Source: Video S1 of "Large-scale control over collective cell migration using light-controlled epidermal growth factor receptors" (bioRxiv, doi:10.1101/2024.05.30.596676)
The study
The authors express a light-controlled EGF receptor (OptoEGFR) in cultured human epithelial cell lines, shine blue light on chosen parts of the cell sheet, and ask how the cells and tissue respond and which signalling pathways are involved.

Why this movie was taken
It is part of the first description of the tool in RPE-1 cells (immortalised human retinal pigment epithelium), plated as a confluent monolayer. OptoEGFR is a membrane-anchored fusion of FusionRed, a light-responsive clustering module (FUS N-terminus and Cry2) and the intracellular part of EGFR; 450 nm light is used to activate it. Grey shows FusionRed fluorescence, which marks OptoEGFR expression and localisation; there is no separate nuclear marker. The blue circle, about 200 µm across, marks the region lit with 450 nm pulses every 2-3 min; cells outside it are not deliberately lit. Single panel. The clock shows hh:mm after stimulation, 00:00 to 20:00, about 10 min per frame (from the frame count). Scale bar 100 µm.

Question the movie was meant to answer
Does local light activation of OptoEGFR inside a continuous monolayer change the behaviour or arrangement of cells, and if so, where and when?

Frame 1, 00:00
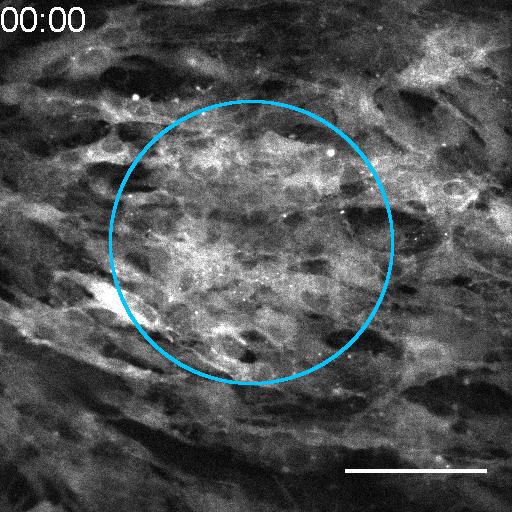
These RPE-1 cells form a continuous sheet in which each cell's migration, contractility and adhesion are mechanically coupled to its neighbours. Normally, ligand brings EGF receptors together so that their kinase domains phosphorylate one another's tails, feeding Ras/Erk, PI3K, Src and PLCγ signalling. OptoEGFR keeps the intracellular machinery but replaces ligand with light: Cry2 oligomerises in blue light, and FUS strengthens the clustering. Because Cry2 reverts in the dark within minutes, repeated pulses should sustain signalling. The experiment asks whether a patch of active cells, surrounded by unlit neighbours carrying the same receptor, will move, change shape or rearrange.

At this starting point the sheet is crowded and shows no organised response to the circle's edge. Many cells are spindle-shaped and locally aligned, with long, parallel bodies running past the lit region, as is typical of dense RPE-1 cultures. OptoEGFR is spread broadly over cell surfaces, leaving some nuclei as dimmer ovals. Expression varies greatly between cells; the darkest patches are probably low expressers, although FusionRed alone cannot exclude small gaps. The circle already contains many relatively bright cells, so brightness there is not itself evidence of activation. The scattered puncta occur on both sides of the boundary and probably include vesicles or debris, rather than specifically light-induced clusters.

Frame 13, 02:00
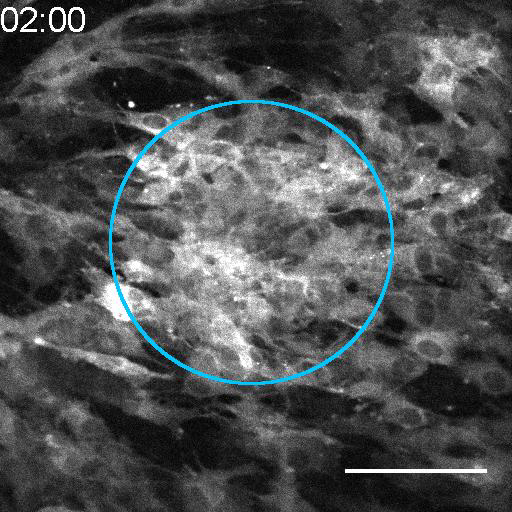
The sheet is beginning to rearrange around the lit patch, with some cells outside it moving in. The clearest are bright cells at the upper-left border: over two hours they shift inward by very roughly 30 µm, most visibly in the second hour, trailing thin processes. Tissue to the right is creeping in too, by about 10 µm on average, starting within the first hour, and a dark gap at that border narrows. The brightest cell on the lower-left edge shortens into a compact body. Within the circle, cells look more closely packed and OptoEGFR signal rises by about a tenth, while darker gaps or low-expressing areas open below it.

Inflow from both left and right already suggests convergence rather than a one-sided drift, although the tissue below and at lower left hardly moves inward. Activated cells are probably pulling on coupled neighbours, or releasing a cue that attracts them; these frames cannot separate the two. The brighter signal could reflect crowding or thicker cells as well as receptor redistribution, and no distinct clusters resolve.

Cells also round up and split in two, once inside and twice outside the circle, so these divisions are not evidence of a local mitogenic response.

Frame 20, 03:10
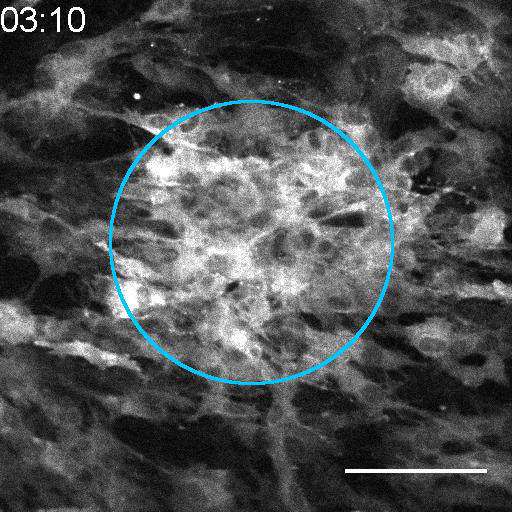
Inflow strengthens and is now fastest from the right, where tissue moves in at about 11 µm per hour on average, roughly twice the rate on the left. Convergence remains lopsided: at lower left most cells drift along the border rather than toward it. Just outside the right border, an elongated OptoEGFR-bright cell pulls its outer end inward by roughly 30-40 µm, mostly before about 02:40. Its thin trailing process then gives way to beaded strands across a widening dark area, as expected when a migrating cell's rear detaches and leaves retraction fibres. The compact cell at the lower-left edge also moves about 10 µm inward, and a radial strand of cells below the circle becomes clearer.

Inside, OptoEGFR signal brightens further and the dark wedge near the right edge shortens, consistent with compaction. Outside, dark areas enlarge, probably because cells are thinning, stretching or separating as neighbours leave, although low expressers could occupy them. Far outside at lower right a cell rounds up and divides by 02:50, so unlit cells keep cycling.

Unlit cells moving inward implies that something passes across the light boundary, but pulling through junctions and a secreted attractant both still fit. The bright upper-right cluster stays well outside.

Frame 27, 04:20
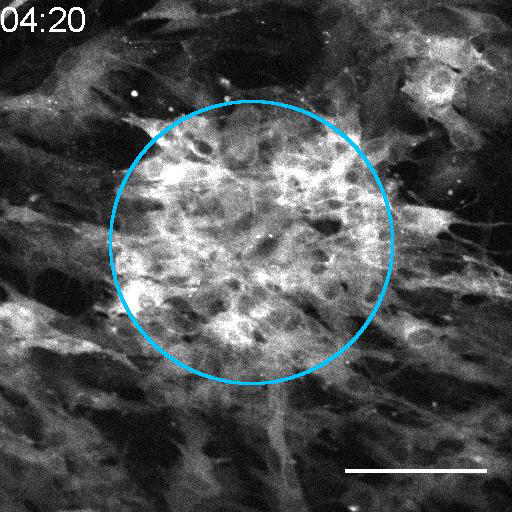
Convergence continues, and individual unlit cells are now clearly travelling toward the patch. The clearest, an OptoEGFR-bright cell to the right, barely moves for the first 10 minutes or so, then advances steadily by about 40 µm, roughly 0.5 µm/min, a plausible crawling speed for RPE-1 cells. Its rear tapers into long retraction fibres while its inner side meets the cells at the border. That polarity suggests active migration, but pulling through junctions could produce it too. At the upper left, the earlier inward-moving cell has withdrawn most of its long tail.

Inside, cells pack closer to the right border, where OptoEGFR brightens, and the dark wedge shortens into a rounder gap, consistent with compression. Unlit cells that cross the edge should become activated themselves, perhaps holding them there.

Outside, dark areas widen, but the one at upper right still contains a faint, spread cell, so not all darkness is bare substrate. The bright cluster beyond it has hardly moved, so the response remains uneven.

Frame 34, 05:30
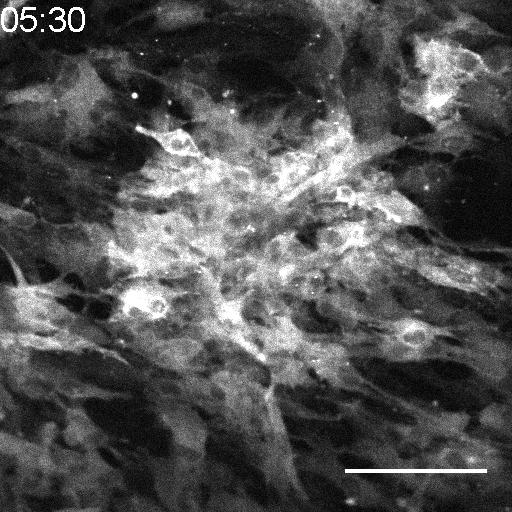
Inflow continues, but the packed cells inside the patch are starting to rearrange rather than simply compact. From about 05:00 the tight cobble of cells gives way to elongated ones: a long OptoEGFR-bright cell stretches across the lower part, oblique bright bodies form at upper right, and darker clefts open between some of them. This probably reflects cells polarising and sliding past one another under tension or crowding.

The bright cell on the right advances a further 20 µm or so, reaches across the patch border, then nearly stops by 05:20. Its retraction fibres still stretch outward, which fits slowing on contact with crowded cells, or residual adhesion behind it. At the upper left, a cell rounds up, then becomes spindle-shaped with a tail pointing outward. The distant upper-right cluster contracts in place without joining.

Far outside at lower right a cell rounds up and splits in two by 05:20, another division among unlit cells.

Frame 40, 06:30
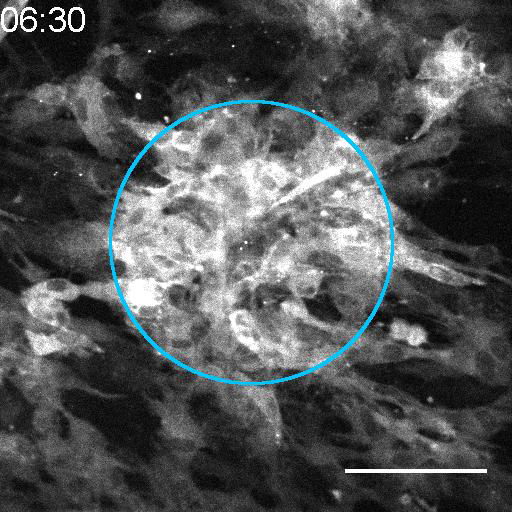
Convergence not only persists but recruits more of the surrounding sheet. Directly below the patch, the radial strand's far end withdraws inward by about 35-40 µm over the hour, fitting rear retraction of a cell moving in. At the left, spread cells shorten into compact bodies joined to the patch by a bridging process, and the elongated cell on the right slides some 15 µm farther in. The bridge makes direct mechanical pulling plausible, without excluding an attractant.

Inside, the oblique cells condense into a narrow, OptoEGFR-bright spindle beside a dark, probably low-expressing zone, while the long lower cell contracts into a rounded body. Packed cells are thus still changing shape and sorting past one another.

The upper-right cluster grows a tail toward the patch, though this could be a trailing rear. A cell just outside at lower right rounds up by 06:20 and becomes lobed, probably dividing.

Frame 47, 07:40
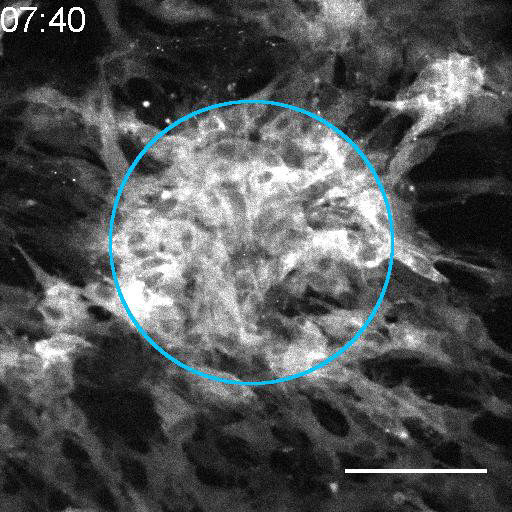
Convergence is now reaching cells that had lagged, and many of those arriving are stretched along lines pointing into the patch. Below it, the radial strand withdraws roughly another 30 µm, mostly by 07:00, and merges with the border. On the right, the elongated cell's outer end retracts by a similar distance, leaving a fibre behind. The distant upper-right cluster stays mostly in place but sends two processes toward the patch, one meeting elongated cells near the border, while a thin tail points outward. That makes the inward tail seen earlier more likely a leading protrusion than a trailing rear.

Inside, the OptoEGFR-bright spindle broadens and loses its outline by about 07:00, and the central dark zone shrinks as long cells align around it. Neighbours are probably closing in or overlapping, but one view cannot establish layering. The lower-right gap persists, so packing remains uneven.

The rounded cell outside separates into two by 06:40, confirming division, then flattens back into the sheet.

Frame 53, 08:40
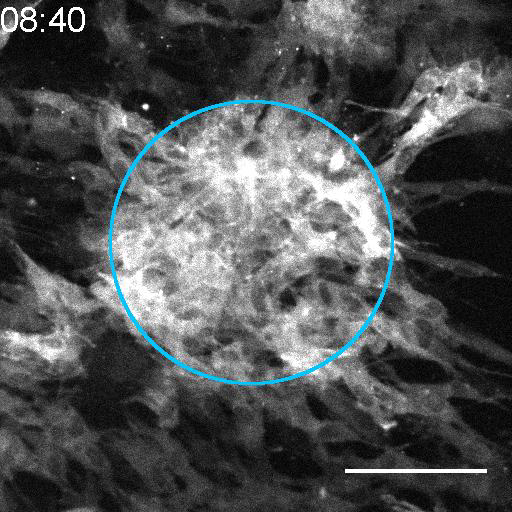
The upper-right cluster, which had lagged outside, is now being drawn into the convergence. From about 08:10 it changes from a compact knot into a body stretched toward the patch, and its OptoEGFR-bright mass shifts inward by roughly 20 µm behind the process already reaching the border. This supports that process being a leading, probably load-bearing one, though active crawling and pulling by neighbours remain inseparable. The elongated cell on the right draws its outer end in by nearly 40 µm and merges with the border by 08:40; thin processes still span the dark area behind it. At lower left, compact cells lengthen into a wedge joined to the patch.

Inside, long parallel cells give way to a more cobbled packing, and the bright arc above the lower-right gap breaks up while the right border brightens. That gap splits into smaller dark spaces, so cells keep exchanging places as they compact. A very bright rounded cell appears by 07:50 and narrows without dividing; it could be mitotic, dying or being extruded.

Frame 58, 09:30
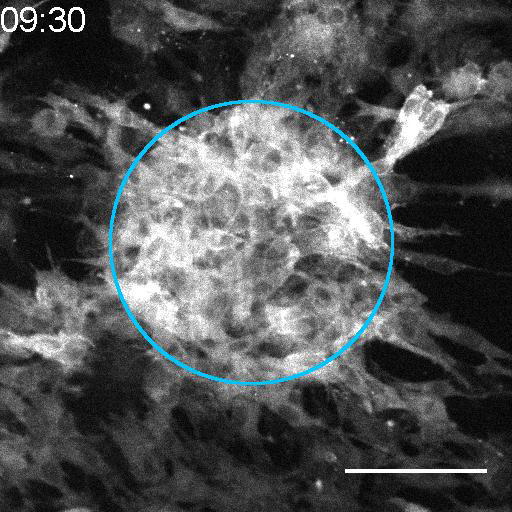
Convergence now draws the upper-right cluster out into a chain: its leading cells shorten toward the patch while the outermost cells stay behind. Between about 09:00 and 09:30 the outer end of its OptoEGFR-bright mass draws in by roughly 25 µm as its inner process stays anchored at the border. The trailing cells round up; a thin bright tail still runs back from the leaders to them, and a broad, dimmer cell lies alongside, so the chain is stretched rather than broken. This fits contraction along a chain of attached cells, although active crawling by the leaders could do the same. At lower left, the outward-pointing tail withdraws by about 09:00 and the bridge to the patch dims, so not every contact lasts.

Inside, the right-border arc condenses into a compact oblique band and a cobbled packing persists, while the lower-right gap reshapes without closing. The very bright rounded cell becomes cone-shaped, shrinks to a speck by 09:10 and disappears. No daughters are visible, so death, extrusion or movement out of focus is now likelier than mitosis. Below right, the opening outside the patch widens between stretched strands, probably reflecting continuing tension.

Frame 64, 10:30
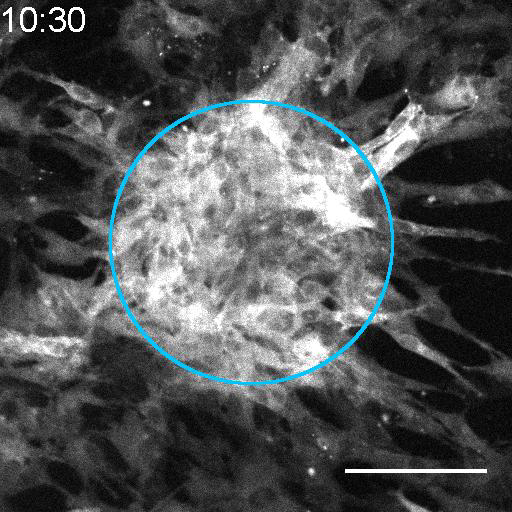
Convergence draws in a distinct stream of cells from above the patch, a side where tissue had crept in more slowly than on the right. Late in the hour, mainly after 10:10, spread cells there narrow into an oblique, OptoEGFR-bright stream continuous with a bright streak inside, probably by aligning and contracting along the line of tension. Inflow straight from the right, by contrast, slows.

The upper-right cluster advances roughly 20 µm, its front now inside the patch. The outer cells remain joined to it by the bright tail and the broad, stretched cell beside it, so followers are being pulled or are crawling after it. At the right and lower right, cells remain stretched into radial strands while dark openings persist or widen.

Inside, the lower-right gap narrows to a dark slit by about 10:00, then mostly fills by 10:20, with a small dark spot left at 10:30. Fine, parallel cell bodies appear beside it, consistent with neighbours sliding in or overlapping as packing tightens. The bright right-border band also shortens and moves inward by roughly 10 µm.

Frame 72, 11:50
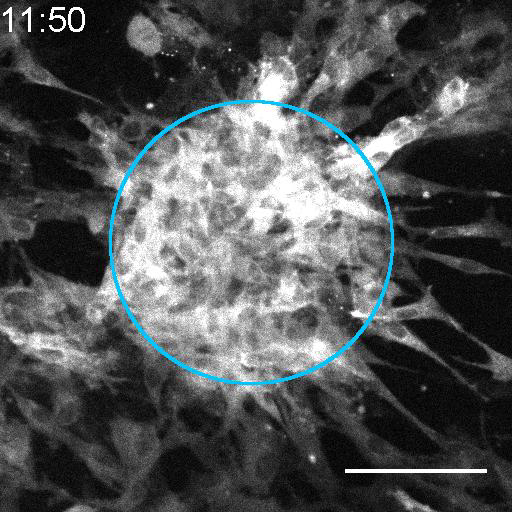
Convergence continues, now as shortening of the streams feeding the patch. Above it, the oblique stream contracts into a compact OptoEGFR-bright mass at the border, its outer end coming in by roughly 10 µm. At the upper right, the leaders push farther across the border while the outermost cell barely moves and becomes more compact, so the chain is still stretched between them. Below the patch, cells narrow into radial strands, and on the left two openings merge as the cells between them withdraw. Recruitment by tension passed from cell to cell would fit, but so would individual crawling.

Inside, the bright right-border band spreads toward the centre and breaks up the darker central zone, leaving small dark ovals, probably nuclei or low expressers. The lower-right gap reopens at 10:40 as a crescent around a rounded cell, as if that cell had briefly let go of its neighbours, and later breaks into slits: packing here fluctuates.

Far above, a cell rounds up by 11:40, possibly entering mitosis, but has not divided.

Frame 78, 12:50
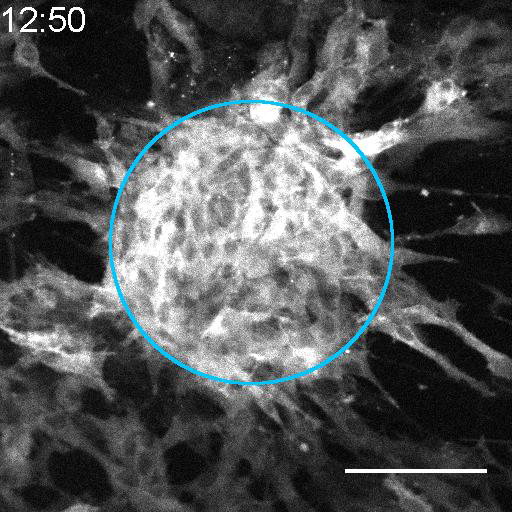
The packed cells have now pulled away from part of the lit border, so the mass is shrinking inside the patch there as well as gaining arrivals. On the right, an OptoEGFR-bright band still reaches the circle at 12:10. A dark notch opens there by 12:20, and the edge withdraws by roughly 25 µm by 12:40, leaving a smooth, concave contour. At about 1 µm per minute this is a gradual retraction, as when cells under tension lose their hold on the substrate and shorten; contractility could drive it, but nothing here reports it. Thus the light boundary itself does not fix the mass's shape.

Elsewhere inflow continues: the outer end of the bright mass above moves about 15 µm inward toward the border, and radial tails at right and lower right shorten by some 35 µm. One outer cell at right stays behind, its inward process thinning to a beaded strand.

Inside, the bright band resolves into cobbled cells around dim ovals, probably nuclei; their small footprints suggest taller, crowded cells.

The rounded cell far above divides by 12:00, confirming mitosis, and its daughters spread.

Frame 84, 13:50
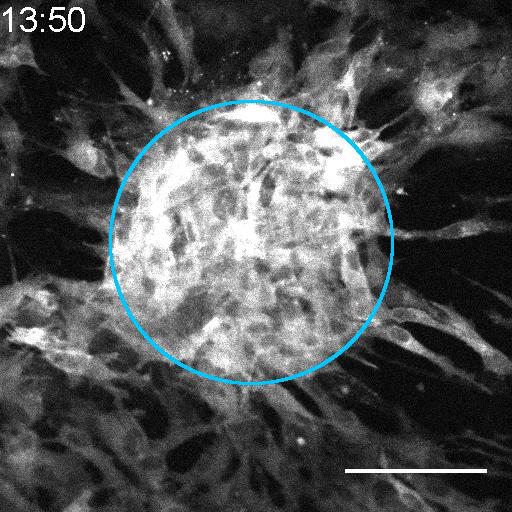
The mass keeps retracting on the right, but newly arriving cells now refill the space it leaves. The corner of packed cells still touching the lit border withdraws by 13:10, and the retreating edge moves lower. The upper notch then fills with dimmer cells, and by 13:50 elongated bodies occupy most of the lower gap. Retraction and recruitment therefore run side by side.

A process from the outer right cell bridges the gap to the receded edge by about 13:20, then thickens and stays attached. The thin beaded strand was thus re-formed or reinforced, probably by a new protrusion. At the upper right, the OptoEGFR-bright leaders slide into the patch, their rear shortening by nearly 30 µm to leave fine strands, while the outer cell advances only about 10 µm.

Inside, the bright mass at the top spreads into an arc along the border, and a bright focus forms near the centre, probably through crowding or overlap. A triangular gap at lower right opens around 13:20, then shrinks, so packing remains fluid.

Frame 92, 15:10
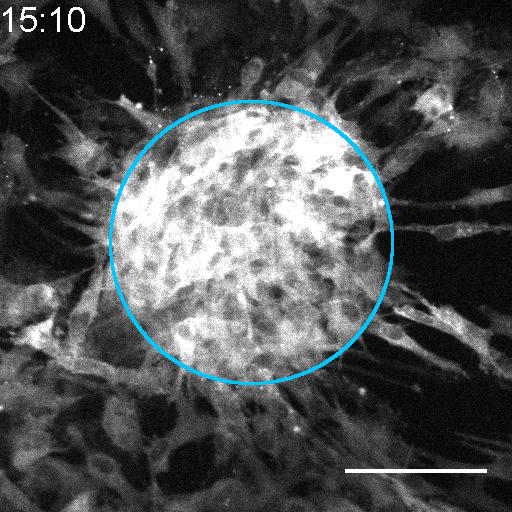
The mass continues to take in cells and rearrange, while the surrounding sheet pays for it by stretching and, in places, losing contact. At the upper right, the OptoEGFR-bright leaders are absorbed into the patch. The strand linking them to the outer cell is still taut at 14:40 but no longer visible by 15:00, and that cell has hardly moved, so this link probably failed or detached. At lower left, broad cells beside the border separate from about 14:40, leaving a dim area framed by narrow, stretched bodies; a thinly spread cell may still occupy it. On the right, a second radial cell extends a fine process to the border, so recruitment continues.

Inside, the central bright focus disperses by about 14:30, and brightness spreads across the upper half around many small dim ovals, probably crowded nuclei, though near-saturated signal hides relative receptor levels. The long cell beside the right gap merges into its neighbours by 14:40, but a smaller notch opens above it by 15:00: this margin keeps remodelling rather than sealing.

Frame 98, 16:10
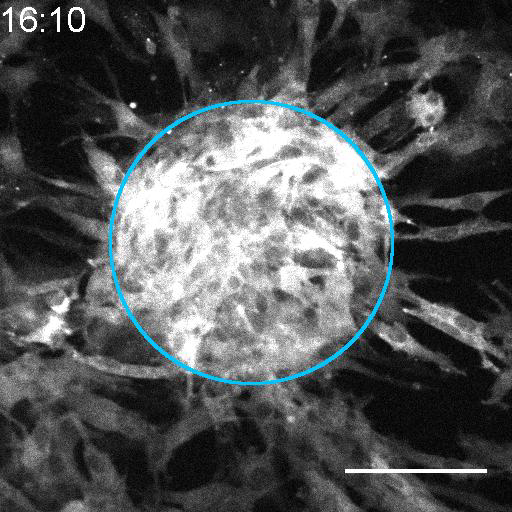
The mass's last open right margin closes, while its packed cells keep reorganising. Elongated cells span the notch beside the border, and it fills with dimmer, nucleus-bearing cells by about 15:40, so the margin has, for now, sealed. From 15:40 to 16:00 many upper cells lengthen into curved, OptoEGFR-bright bundles running roughly parallel to the border. In other dense spindle-cell cultures, confinement and circumferential tension align cells this way, and that is probably happening here. A dark oval framed by bright cells also persists right of centre; it could be a gap, a low expresser or a large nucleus.

Outside, traction continues unevenly. The upper-left cell elongates and slides nearly 20 µm to the border, and a right radial cell body moves inward by roughly 15 µm. At lower left, a cleft opens by 15:40 as cells withdraw toward the patch, leaving a narrow cell still bridging below. The stranded upper-right cell rounds up, perhaps after losing tension or before mitosis; no division is visible.

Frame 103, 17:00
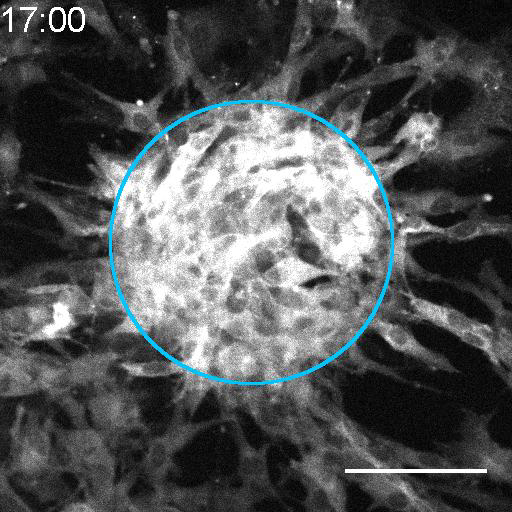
The mass keeps absorbing cells and re-sorting, but at one point on its right margin a cell also moves outward. There, an OptoEGFR-bright cell appears to emerge from the lit border after 16:10, tapering toward a second radial cell; by 16:40 its nucleus-bearing body sits some 15 µm beyond the circle, with dimmer cells forming a smooth concave edge below it. It is probably being pulled out by the cell it is attached to, as expected for tissue held taut between anchors, though a protrusion of its own would look similar. Just above, an unlit radial cell's nucleus and body slide inward by roughly 25 µm and its tail comes in behind, again about 0.5 µm/min. The narrow lower-left bridging cell loses its outer hold, mostly between 16:30 and 16:40, and shortens by about 35 µm.

The upper-right cell I called stranded re-spreads and shifts inward without dividing, so premitotic rounding now looks unlikely.

Inside, the dark oval tilts and joins a second dark patch by 16:50, forming a long grey body around a darker oval. It is probably an elongating low-expressing cell with its nucleus, rather than a gap. The blacker slit beneath could be a real cleft between bundles.

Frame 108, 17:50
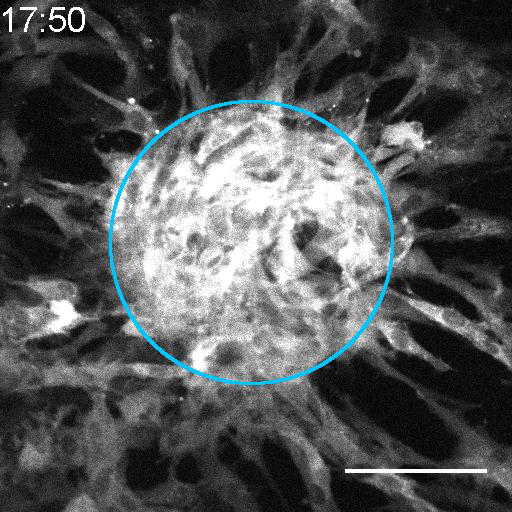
The mass holds its place while its packed cells keep jostling and the unlit sheet continues to feed it. On the right, a radial cell's nucleus slides another 20 µm inward, nearly reaching the border. The OptoEGFR-bright cell that had moved out beside it loses its outward taper by 17:30 and rounds against the margin, its nucleus still just outside the circle. The compact, OptoEGFR-bright upper-right cell advances roughly 10 µm, confirming that its earlier standstill was temporary.

Inside, the low-expressing body lengthens until about 17:20, then narrows. By 17:50 grey material separates two dark patches, while the slit beneath it fills from about 17:40. Neighbours are probably spreading over or squeezing between, so calling it a single elongating cell was too firm; two low expressers, or a gap being overgrown, also fit.

At the left, clefts open around the very bright cell, leaving only a thin strand joining it to the patch, while just below, cells align into a straight band reaching the border. Below the patch, cells narrow into radial strands between elongated openings. Tension carried along fewer, straighter cell chains would explain both, though aligned crawling could contribute.

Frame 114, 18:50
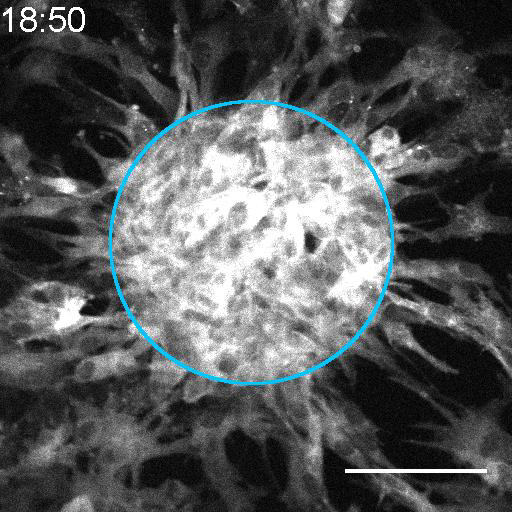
The mass is largely healing its dark interior while taking in the cells waiting at its right edge. The upper dark patch greys over by 18:10 and the lower soon after, as neighbours spread across or squeeze in. A small black spot reopens beside a bright spindle at 18:40, so packing is still fluid. From 18:30 an OptoEGFR-bright cell inside the right border broadens into a wedge with a splayed inner edge, probably spreading into that softer zone.

Outside, the cell bodies bulging beyond the right border are drawn in. The bright cell's nucleus crosses back into the patch by 18:20, ending its excursion, and the radial cell's nucleus reaches the border by about 18:30, after which it can no longer be followed; openings crossed by thin strands remain. The upper-right cell advances roughly 10-15 µm to the border.

At lower left, the inner end of the straight band, where the narrow bridging cell lies, condenses into a short bright body by 18:10 and is gone at the border by 18:30, probably drawn in or overlapped. The cells behind then become shorter and broader, so the alignment was transient, probably because that link was lost. The very bright left cell barely moves despite its link to the patch.

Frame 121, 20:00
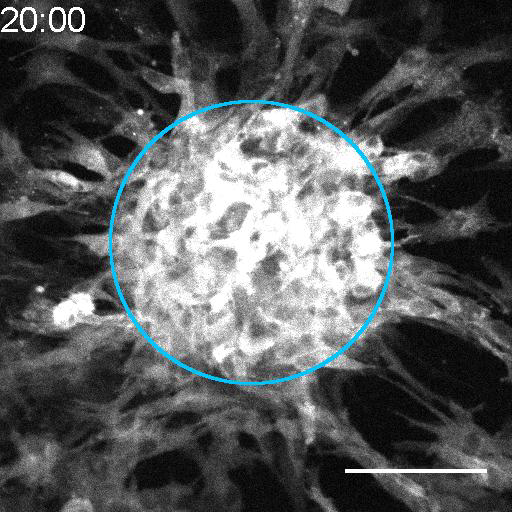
The mass ends the movie still held at the lit patch, closing gaps and reorganising while the unlit sheet stays stretched toward it. The reopened black spot widens by 19:00, narrows to a slit by 19:20 and is gone by 19:40, as neighbours squeeze in or spread over it. The OptoEGFR-bright wedge gives way to compact, cobbled cells along the right border by 19:40, so its spreading was brief. Brighter and dimmer domains now contrast more strongly, probably reflecting overlap, thickness and unequal expression.

Outside, the upper-right cell joins the border with a follower behind it. Below right, a hooked tail withdraws or merges with a neighbouring strand after 19:20, enlarging the opening. The very bright left cell compacts into a lobed body by 19:40 without clear division, still tethered to the patch.

Over 20 hours, then, local activation is accompanied by sustained convergence of initially unlit cells. Pulling, attraction and active crawling remain unseparated, and this movie has no unlit or kinase-inhibited control.

